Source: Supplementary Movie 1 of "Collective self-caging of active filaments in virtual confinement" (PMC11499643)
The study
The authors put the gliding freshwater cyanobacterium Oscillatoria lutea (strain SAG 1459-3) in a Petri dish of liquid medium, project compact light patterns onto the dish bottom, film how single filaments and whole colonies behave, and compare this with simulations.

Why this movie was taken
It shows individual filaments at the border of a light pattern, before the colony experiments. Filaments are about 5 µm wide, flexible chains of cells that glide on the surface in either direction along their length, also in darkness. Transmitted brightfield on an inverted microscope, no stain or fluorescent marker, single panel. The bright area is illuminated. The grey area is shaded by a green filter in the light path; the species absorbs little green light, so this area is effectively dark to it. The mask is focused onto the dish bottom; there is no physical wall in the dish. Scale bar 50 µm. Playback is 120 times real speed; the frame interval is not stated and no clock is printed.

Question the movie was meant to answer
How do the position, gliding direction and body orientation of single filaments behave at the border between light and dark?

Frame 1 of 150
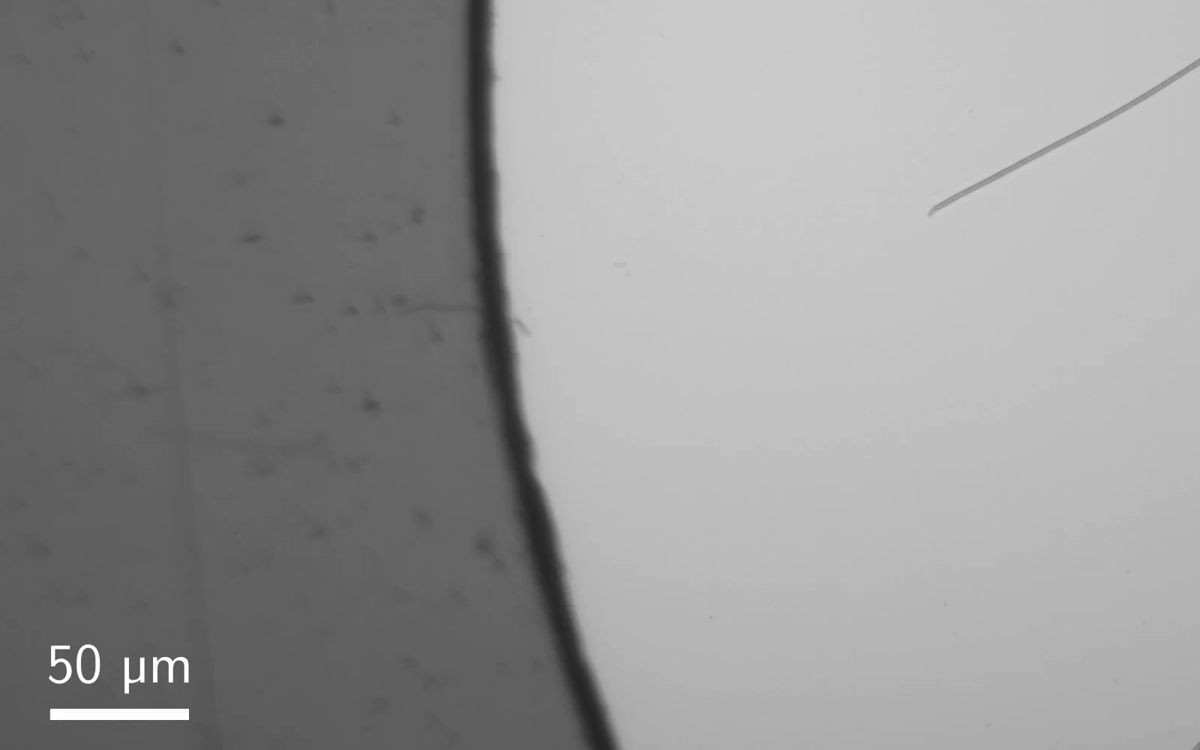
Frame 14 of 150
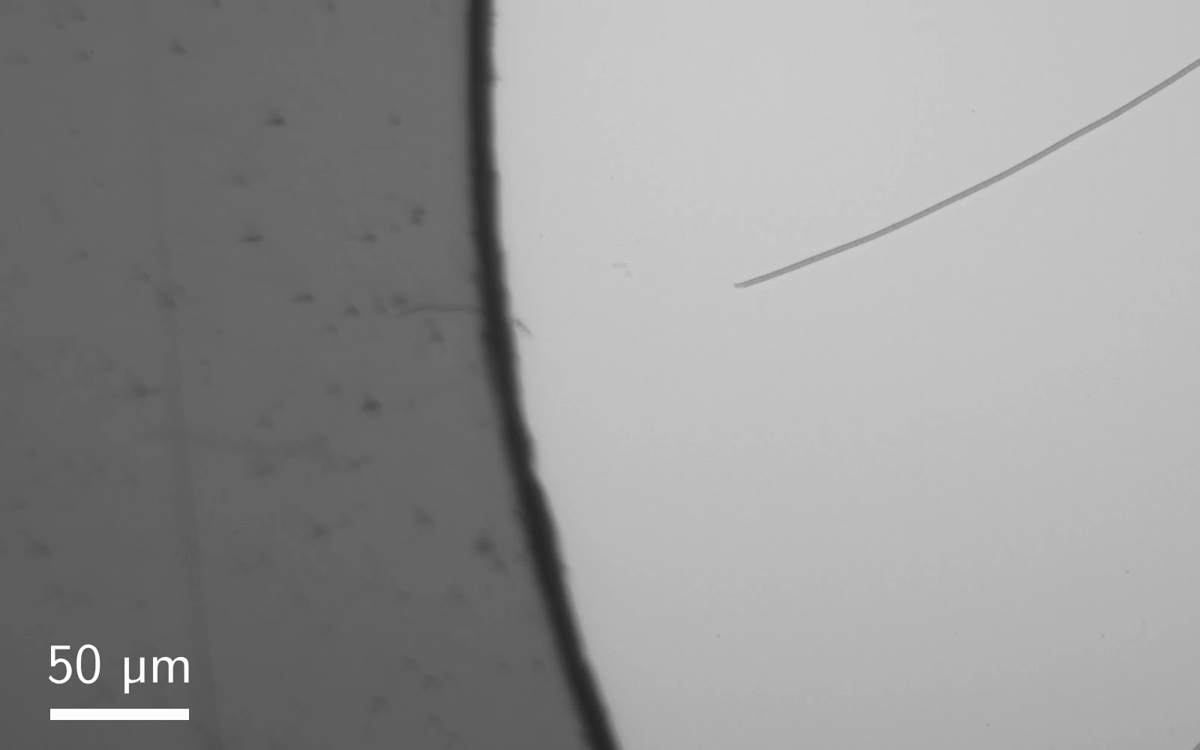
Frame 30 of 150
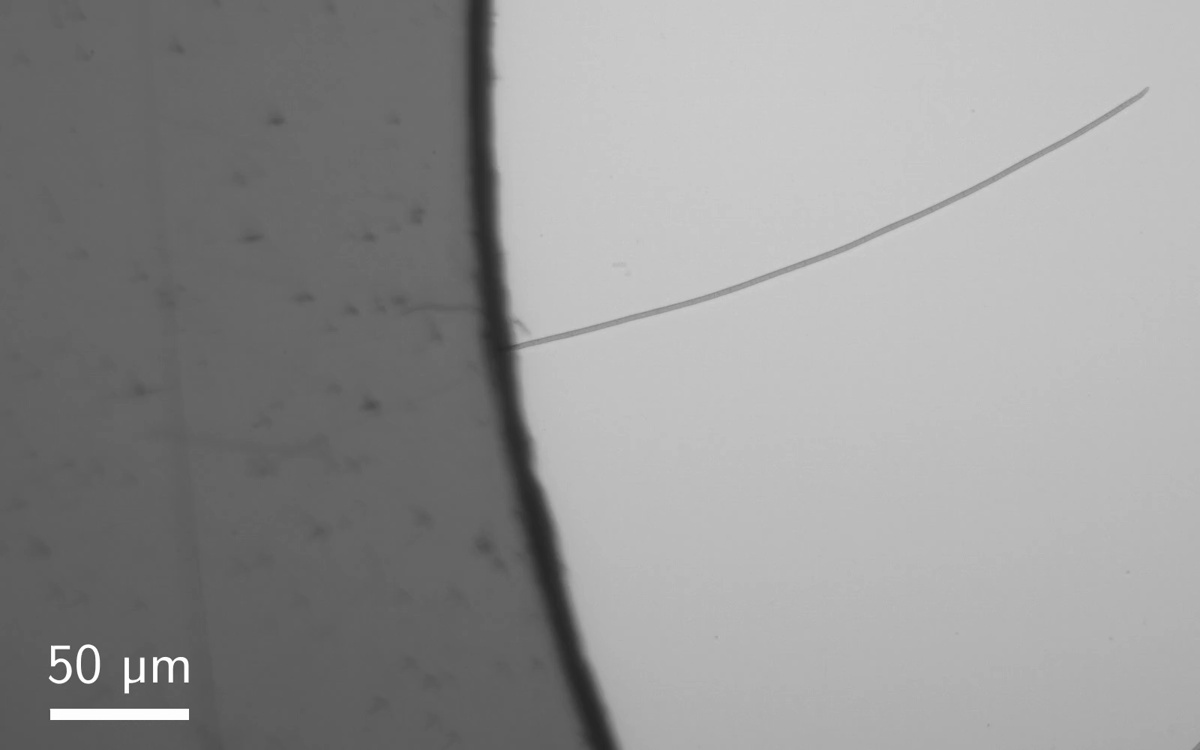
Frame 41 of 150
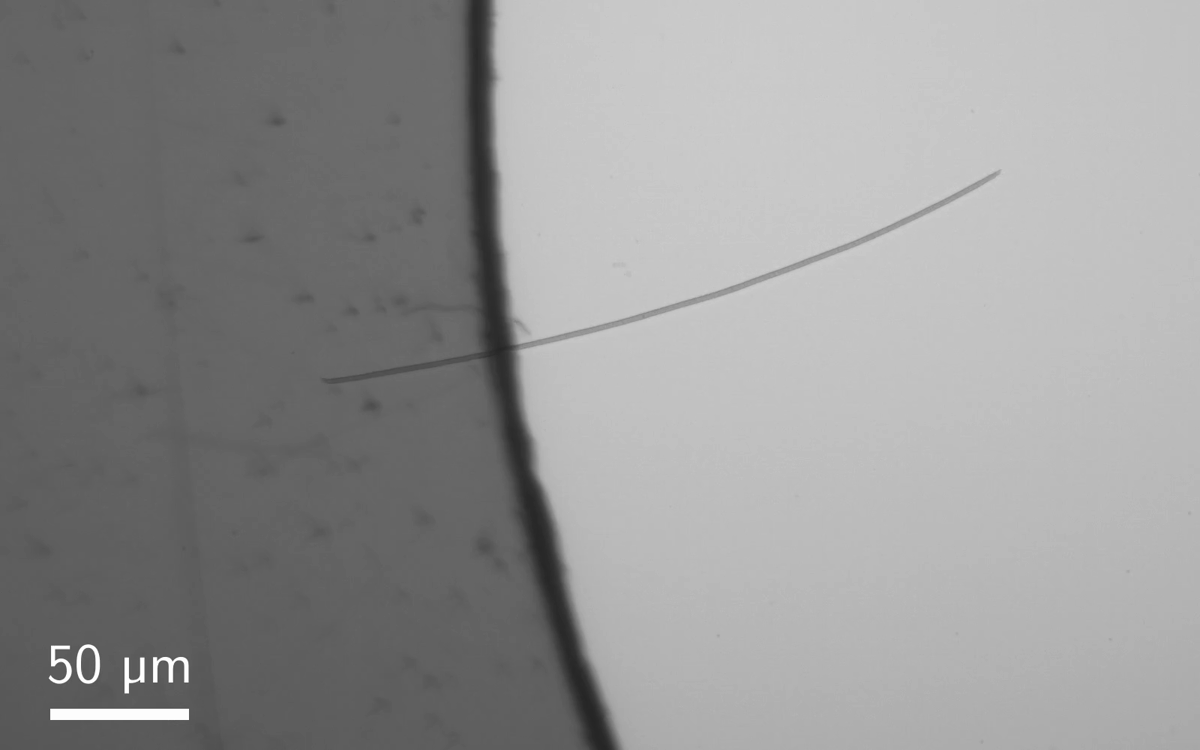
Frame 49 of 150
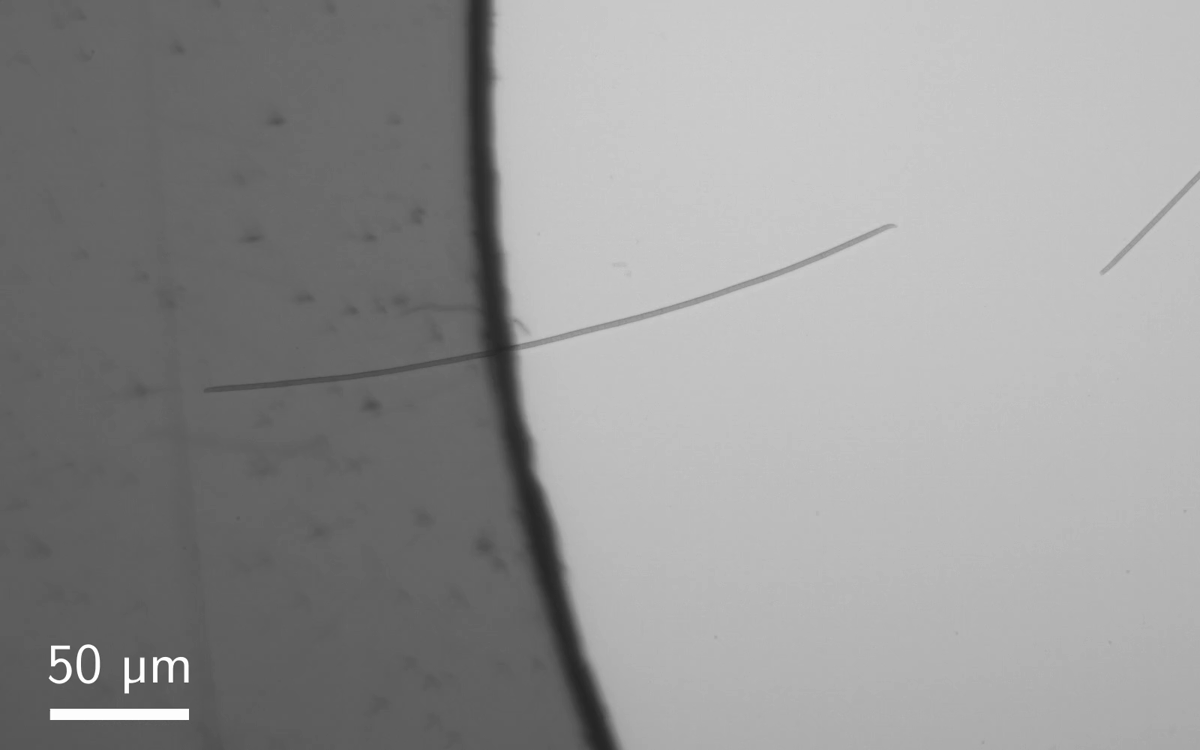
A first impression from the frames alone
Every filament turns the same way: six of six path segments bend clockwise, whichever end leads. Frames: filament 1 veers clockwise inbound and again outbound with its other end leading. Filament 2 does the same. The third filament does so entirely in shade and the short fourth entirely in light. The long chains turn with a radius of roughly several hundred µm. Established: many filamentous cyanobacteria rotate about their long axis while gliding. Inference: a propulsion screw of fixed handedness pressed on the surface would give the same turning sense for either leading end and without any light cue, so chirality fits better than phototactic steering. Such a bias could shape curling and packing in colonies. Only four chains are seen, so chance alignment is not excluded, and true handedness depends on the viewing side and any image flip.

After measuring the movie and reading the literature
Gliding filaments bend right, whichever end leads
In this movie all six measured paths of four gliding cyanobacterial filaments bend to the filament's own right as seen in the image, and both filaments that reverse leave their old track and bend right again with the other end in front; whether this holds for the species, and why it happens, is not tested.

Filaments of Oscillatoria lutea glide along their own length and reverse on entering shade. The first reader noticed that every path bends clockwise. I traced all centrelines and tips; the stage is still to 0.15 px.

First, what is missing: no large sample of isolated filaments, no image-orientation calibration and no view of spin sense exists here, and the positive control for my Movie 2 test crashed. The claim therefore covers four filaments in one movie.

Within them the observation holds. Six of six legs bend clockwise, and centreline fits agree for both long filaments on both legs. Taken in halves, the short legs are mostly not significant, and one half has the opposite sign. The strongest evidence follows reversal. Each body lies on the track its leading tip laid down, so retracing means turning anticlockwise. In two of two reversers this lasts only briefly; then the new front end leaves the old track to its own right, ending 93 and 78 px away where track scatter is under 1 px. Absolute bending thus switches with gliding direction, which rules out drift, tilt, a uniform light gradient and fixed body curvature as sole causes.

The tips add a clue. They are slightly hooked, and in 8 of 11 windows the hook flips sides regularly, about 0.41 cycles per frame in filament 1 and 0.34 in filament 2. Axial spinning would look like this. That a screw pressed on the floor then pushes either leading end to the same side is inference.

Is it general? Chance is p=0.03 for six independent legs but 0.125 for four filaments. In Movie 2, newly laid sections show no significant bias (68 of 121), whole bodies a slight clockwise excess (76 of 121), and strong bends are rare. A shape-based test failed its own control. Movie 2 thus neither confirms nor refutes a weak bias, and speaks against strong turning as the rule.

The paper does not report turning sense. It calls the motion one-dimensional, and its model retraces incoming paths. Fig. 1c shows the shapes uncommented and implies the movie's scale bar is about twofold too small, so radii are probably 1-1.7 mm.

The effect is known elsewhere. A 2026 PNAS paper describes Lyngbya on agar turning right, backtracking after reversal, then turning right with the other end, and ties this to axial rotation. It found no determined sense in submerged filaments. What is left as new is the species and the submerged setting.

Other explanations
1. Chance alignment of wandering paths. For: n=4 filaments (p=0.125), Movie 2 newest sections 68/121, strong bends rare there. Against: smooth arcs, 2 of 2 reversers switch absolute bend. Likelihood 0.5.
2. Fixed intrinsic body curvature. For: the reviewers' reply mentions spontaneous curvature. Against: it would flip turning sense on reversal; F1 and F2 become S-shaped instead. Below 0.05 as sole cause.
3. Flow, tilt, drift or light gradient. Against: drift <=0.15 px; westbound paths bend north and eastbound paths south, so a uniform field fails. Below 0.05.
4. Phototactic or edge steering. Against: same sense inbound, outbound, in shade and in light. Below 0.05.
5. Slime-track following. Explains the initial retracing, not the exit to the right. Contributory; slime is not visible here.
6. Non-chiral buckling of the pushed front end. Could start departures but should give either side equally; merges with chance.

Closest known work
Nearest: PMC12956854 (opened), Vilfan et al., PNAS 2026, "Chiral gliding: Right-handed navigation of filamentous cyanobacteria". Same: filaments turn right, backtrack along the slime trace after reversal, then leave it and turn right with the opposite end; explained by axial rotation. It shares an author name (Leila Abbaspour) with the source paper. Differs: Lyngbya lagerheimii on agar leaving a droplet; fully hydrated filaments are described as straight, with small rotations "without a determined sense of chirality". Left as new: only the species (Oscillatoria lutea) and the submerged setting.
PMC12286601 (opened): Fluctiforma draycotensis, curved or straight paths and coupled translation and rotation; passages read give no turning sense.
PMC11178357 (opened): gliding mechanics by self-buckling, neglects helical components because they "appear to merely add rigid-body rotation during free gliding".

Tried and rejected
- S-versus-Z shape statistic on Movie 2: discarded, because synthetic chiral filaments gave no dependable signal. Its values were 0.002+/-0.018 (short traces, no bias) and -0.069+/-0.030 (long traces, repeated filaments not removed). Movie 2 median curvature is low, 0.13-0.22 /mm.
- Direction-matched tracking in Movie 2: weak evidence only; the synthetic positive control crashed, so neither the body bias nor the null in newest sections is validated. Kept frames are about 3 min apart; crossings may cause mismatches.
- Drift, splicing and a uniform lateral field: rejected.
- Sense of spin from tip flips: not readable in projection. True handedness depends on unknown image mirroring on the inverted microscope.

